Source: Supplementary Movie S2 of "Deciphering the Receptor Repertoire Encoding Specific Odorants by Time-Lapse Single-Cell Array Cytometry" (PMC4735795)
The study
The authors dissociate olfactory epithelium from 3- to 5-week-old female C57BL/6J mice, settle the cells singly into a chip of microchambers under perfusion, and use an automated microscope to follow calcium in each cell, aiming to find olfactory sensory neurons and the receptors they express.

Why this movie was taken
It tests calcium imaging of many cells at once on the array. The field is one subarea of the chip: 30 × 30 wells (900 wells, 900 × 900 µm), each well 10 µm wide, 30 µm from centre to centre. Not every well holds a cell. Live cells are loaded with the calcium indicator Fluo4-AM (shown in grey, brighter when intracellular calcium rises). Cells are bathed in circulating Ringer solution and exposed to high-potassium solution (100 mM KCl); when it reaches them in the movie is not stated. Images were taken every 10 s. The printed clock, which appears to be h:min:s, runs from 00:00:00 to 00:06:00. No scale bar.

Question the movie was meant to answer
Does the fluorescence of individual cells in the wells change during the recording, and if so in which wells, when, and for how long?

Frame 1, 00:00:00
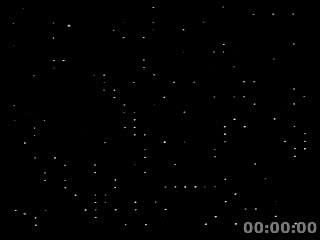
Nearly every bright spot is most likely a single cell from mouse olfactory epithelium, held in its own well and cut off from its neighbours and supporting tissue. Dissociation should yield olfactory sensory neurons along with sustentacular and basal cells, and the image alone cannot tell them apart. In an intact neuron, odorant binding to its receptor raises cAMP, opens cyclic-nucleotide-gated channels and lets calcium in; pumps and exchangers then clear it. High potassium bypasses the receptor: 100 mM KCl collapses the potassium gradient, so the membrane depolarizes and voltage-gated calcium channels open. It therefore tests which cells are excitable, whatever receptor they express. Cells with few such channels should respond weakly or not at all.

About 140 of the 900 wells show signal now, so most wells are empty or hold cells too dim to detect. Two bright bodies lie between wells, one near the upper left and one near the lower left corner, so they are probably loose cells, clumps or debris. The glowing cells have probably cleaved Fluo4-AM and kept the dye behind an intact membrane. Their brightness ranges from barely visible to strong, even between adjacent wells, but Fluo4 intensity depends on dye loading and cell size as well as calcium. A bright cell is therefore not necessarily an active one. This frame is the starting level for each cell, probably at rest in Ringer, against which later changes can be judged.

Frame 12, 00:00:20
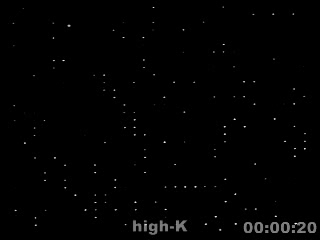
The "high-K" label has just appeared, but the cells in the wells show no calcium rise. Their brightness matches the starting frame within flicker, dim and bright cells alike. Voltage-gated calcium channels open within milliseconds of depolarization, and Fluo4 reports the entry in well under a second. The likeliest reading is therefore that the label marks the solution switch and 100 mM KCl has not yet built up around the cells. A failure of all of them to respond cannot be excluded, but it is too early to conclude that.

Two bright objects did change, though probably not by signaling. The loose body near the lower left corner has left, and an off-grid spot now lies about twenty columns farther along the lower edge, after an intermediate position about halfway. This is most likely a loose cell or dye-filled debris carried by the perfusion at about 300 µm per displayed image. A bright cell in a well near the upper right edge also vanishes before the label appears, so it was probably washed out or lost its dye. Neither disappearance is a fall in calcium, and this cell loss does not need high potassium.

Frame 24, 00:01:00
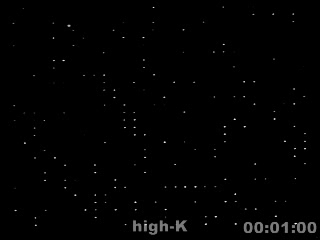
Voltage-gated calcium channels have probably opened in a subset of cells as high potassium finally reached and depolarized them. About two dozen wells that were dark or barely visible now glow with Fluo4, and a few faint cells have brightened. Most hold at baseline until about 00:01:00, then rise together between two successive displayed images, about 16 s apart by the printed clock. This supports the earlier view that the label preceded the solution's arrival.

The responders are scattered among silent wells with no visible front, so KCl probably spread across this subarea faster than the sampling. Cells newly settling into so many wells at once would be unlikely. Some wells that looked empty therefore held loaded cells with low resting calcium.

These excitable cells are candidate olfactory neurons, though potassium cannot reveal their receptor or maturity. In other work every isolated mouse olfactory neuron tested raised calcium in high potassium (PMC4204526), and in human olfactory cultures voltage-gated calcium channels were found in sensory neurons but not in precursors (PMC4926474). Most cells that already glowed do not change. They may lack enough channels or be unhealthy; a saturated image cannot be the general reason, because many are no brighter than the responders have become.

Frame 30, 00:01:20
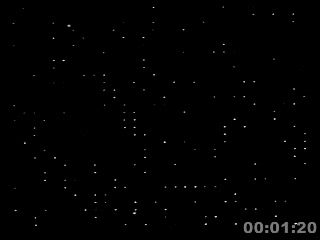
The responding cells are holding their calcium high rather than producing a brief spike. Nearly all wells that lit up at 00:01:00 still glow at similar Fluo4 levels 20 s later, so entry through voltage-gated channels, perhaps slowly inactivating L-type ones, probably still matches or outpaces removal by pumps and exchangers. The "high-K" label has gone, yet no general decline follows. If the solution took about 30 to 40 s to reach the cells, washout should lag similarly, and KCl probably still surrounds them. Slow calcium clearance could look the same.

A few cells depart from this plateau. One barely visible cell brightens clearly, a late responder that may have depolarized or loaded calcium more slowly. Two cells that had glowed steadily from the start go dark or nearly so, and a third, at the top of the central cluster, loses almost half its signal. None of the three had risen with potassium, so this is not recovery from the response; loss of dye or of the cell itself is likelier. A bright object newly beside an occupied well lies off the grid, so it is probably another drifting cell or debris, not a calcium response.

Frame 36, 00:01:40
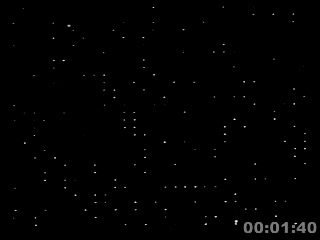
The responding cells are still holding their calcium high. Nearly every well that lit up at 00:01:00 keeps the Fluo4 level it had at 00:01:20. Potassium is probably still around the cells, or calcium is leaving them slowly, and a sustained plateau fits both. The cells that glowed from the start, including the long row of adjacent occupied wells, are mostly unchanged too, but they never rose with potassium, so their steadiness says nothing about the plateau.

Two of these starting-bright cells fade to barely visible while their immediate neighbours stay bright, one in the upper left and the one at the top of the central cluster that had already lost about half its signal. Both end far below their starting level without having responded, so dye leaking from a failing membrane, or loss of the cell, explains this better than recovery from depolarization. One very faint spot appears in a formerly dark well near the lower left corner, perhaps a late responder or passing material.

The off-grid object has gone from beside its well while the cell there remains, and a similar one now lies about ten columns away, which strengthens the drifting interpretation.

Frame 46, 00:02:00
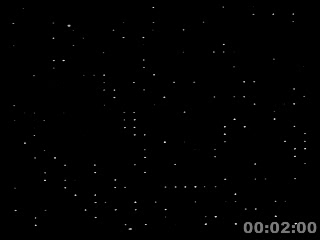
Calcium is starting to fall in the responding cells. The wells that lit up at 00:01:00 have slipped together to about two-thirds of their peak Fluo4 signal, and a few, such as one right of centre, are already nearly dark. Cells that glowed from the start at similar brightness hold steady, so bleaching, focus or illumination cannot explain the drop. The fall begins some 35 to 40 s after the "high-K" label went off, close to the delay between label and rise. Potassium is therefore probably washing out, closing calcium channels so that pumps and exchangers gain; channel inactivation may contribute.

Two starting-bright cells behave differently. One near the lower edge drops from bright to barely visible within one imaging step, then stays there, while its neighbour in the next well remains visible; a dimmer one left of centre nearly vanishes in the same step. Neither had responded to potassium, so dye loss through a ruptured membrane is likelier than calcium clearance. In the bright one, the faint remainder argues against the whole cell being washed out.

The faint spot that had appeared near the lower left corner is nearly gone. The off-grid object now near the lower edge lies upstream of the last one, so it is probably a separate drifting body.

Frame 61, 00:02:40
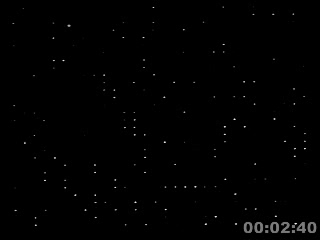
Calcium recovery has spread through most of the responding cells. Just after 00:02:00 they lose much of their Fluo4 signal within about one imaging step, and by now nearly all are below half of their peak, typically near one-fifth. They lie across the whole field. One at the lower end of a column near the right edge almost vanishes while the cells above it stay bright, so a focus or illumination shift is unlikely.

So many scattered cells falling together points to a shared cause, probably potassium washing out, repolarizing cells and closing their calcium channels so that pumps and exchangers win. In isolated olfactory neurons from other studies, blocking sodium-calcium exchange slows recovery from odour-like stimulation (PMC3352878), so that exchanger is a good candidate here.

The cells do not recover equally. In the lower right, one responder still holds much of its rise while the responder in the next well is nearly dark. Local washout should treat such neighbours alike, so their channels, calcium load or clearance probably differ.

Cells that glowed from the start hardly change, as expected if potassium never moved their calcium. The off-grid object near the lower edge is gone, again consistent with drift.

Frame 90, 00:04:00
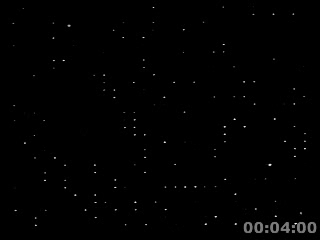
The responding cells have nearly finished clearing their calcium. Most wells that lit up at 00:01:00 are now below one-fifth of their peak Fluo4 signal and several are invisible, about three minutes after the rise. A few are slower, including one near the right edge that still shows almost half its peak. The cells that remain bright are almost all ones that glowed from the start and never rose, so their steadiness is not a prolonged response. The near-complete return supports potassium washout and working calcium extrusion in the responders.

The abrupt change comes between 00:03:40 and 00:04:00, when two starting-bright cells vanish from their wells in the lower right. One had been steady; the other had dimmed a little beforehand and had a bright neighbour that stays. A larger, brighter object appears about one and a half columns from the first empty well, and a dimmer one about five and a half columns from the second, both off the grid. The perfusion has probably lifted these cells out, though unrelated drifting objects are possible. Their disappearance should not be scored as calcium recovery.

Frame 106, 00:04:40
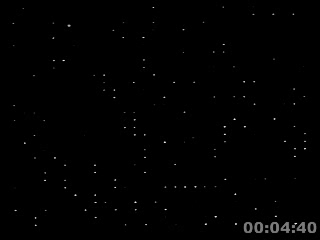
The responding cells are almost all back near their starting level, so little calcium recovery is left to see. Most are dark or barely visible, and the clearest remaining fall is in the slow responder near the right edge, which sinks further but has not reached its dark baseline. The starting-bright cells, including the long row of adjacent occupied wells, keep nearly all their Fluo4 level. Because they did not rise with potassium, this is a steady resting signal, not a lasting response or evidence that potassium lingers.

The clear change is in loose material. Both off-grid objects that appeared at 00:04:00 are gone by 00:04:20, and the two emptied wells nearby stay dark. Perfusion has probably carried the objects away, which fits displaced cells without proving that they came from those wells. A faint object then appears between rows near the centre. It is seen in only one displayed image, so the frames cannot tell whether it has settled or is passing. It is probably debris or a weakly loaded cell, since a responding cell should brighten inside a well.

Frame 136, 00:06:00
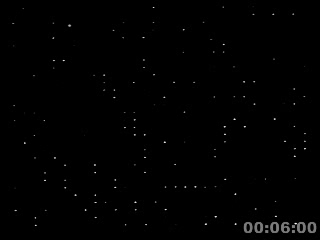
One cell raises its calcium again, without any marked stimulus. It sits left of the lower centre, was faint at the start, brightened with high potassium and had sunk back. From 00:04:40 its Fluo4 signal climbs in steps to about three times that low level, as bright as its potassium peak, holds through about 00:05:40, then falls by a third by 00:06:00. Neighbouring wells do not follow, so illumination, focus or returning potassium is unlikely. A spontaneous calcium rise is the simplest reading, though a failing membrane admitting calcium, or cell movement within the well, could look similar.

Almost all other responders stay near their starting level, so the potassium response was one near-synchronous rise followed by recovery. The cells still bright are mainly those that glowed from the start. Without a second stimulus, the movie cannot establish that responders would respond again. One moderately bright cell in the upper left-centre loses about a quarter of its signal but stays in its well, so it is probably leaking dye or lowering its calcium rather than washing out.

The faint object between rows near the centre is gone by 00:05:00, so it was probably passing debris or a loose cell. Another off-grid object appears only at the end, in the upper right-centre, and should not be scored as a response.

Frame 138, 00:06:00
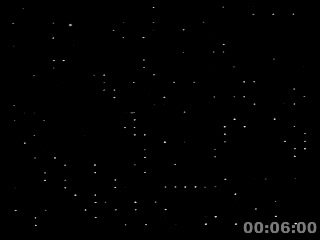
The cells show no new calcium rise in this last step. The responders remain near their starting level, the cell that rose a second time holds its lowered signal, and the starting-bright cells, including the long row of adjacent occupied wells, keep their Fluo4 level. The printed clock has not advanced, so no rate can be assigned.

The one clear change in a well is probably physical. At the top of the central cluster, a dim cell almost vanishes from its well, and a similarly dim, elongated object appears most of a column away, beside the neighbouring cell, which stays put. Perfusion has probably dislodged the cell toward its neighbour, though dye loss plus an unrelated drifting object would look the same. It should not be scored as calcium recovery.

The off-grid object in the upper right-centre is already gone, which supports drift rather than a response.

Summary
High potassium depolarizes an isolated cell, voltage-gated calcium channels open, and the entering calcium brightens Fluo4 until channels close and pumps and exchangers remove it. About 140 wells already glowed at 00:00:00, and most of these cells stayed steady throughout. The high-K label was on at 00:00:20 without a response. About two dozen dark or barely visible wells, and a few faint ones, rose together near 00:01:00 and held a plateau through about 00:01:40, after the label had gone. They slipped to about two-thirds of peak by 00:02:00, most passed below half just after that, and about four-fifths were below one-fifth of peak by 00:04:00.

The fall trails label removal by about 35 to 40 s, close to the delay of about 30 s between label and rise, so potassium washout is the likeliest cause. Starting-bright cells stayed steady meanwhile, which excludes bleaching or focus. The same rise and return occur in the paper's Movie S1, where selected cells brighten under high potassium and lose most of the rise within about a minute of the label going off. Some starting-bright cells vanished, probably through dye or cell loss, and one responder rose again late.

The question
Yes, individual cells change, and the movie largely answers this. About two dozen scattered wells brighten near 00:01:00. Comparing 00:00:00 with 00:01:20 identifies them, including wells in the upper left, along the right side and in the lower right. Most take about one minute to fall to half of peak and about two to three minutes to come close to baseline. The fastest, such as one right of centre, are almost gone by 00:02:00; a few keep a faint signal to 00:06:00, including two on the left and one near the right edge. One responder left of the lower centre brightens again between 00:04:40 and 00:05:40. Most initially bright wells show no clear change. Display steps of about 16 s limit the timing. Off-grid objects and displaced cells are not calcium events.

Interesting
First, most responders were dark or faint at rest, whereas most bright cells did not respond. Many silent cells are no brighter than responders at their peak, so image saturation cannot be the general reason. Responders may be healthy excitable cells with low resting calcium, and the others non-neuronal, immature or calcium-overloaded. In other work, all isolated mouse olfactory neurons tested responded to high potassium (PMC4204526). The pattern is clear, its cause uncertain. Ionomycin and calcium chelation, a viability dye and staining for olfactory marker protein would separate these.

Second, responders recover unequally, even in adjacent wells in the lower right: one is nearly dark while its neighbour still holds much of its rise. That makes local washout a poor explanation and favours differences in calcium load, extrusion or mitochondrial buffering. A co-perfused tracer, repeated potassium pulses and exchanger or pump inhibitors would test it.

Third, the second rise in one responder reaches its potassium peak without a marked stimulus. Spontaneous activity is possible, as is early membrane failure; it is a single case. Longer recording with a viability dye and a calcium-insensitive dye would tell.

Fourth, about nine starting-bright cells nearly vanish from their wells, one before the label appears and others at scattered times. Calcium recovery explains this poorly; membrane failure or detachment is likelier, and high potassium need not be the trigger. Propidium iodide and a Ringer-only control would tell.

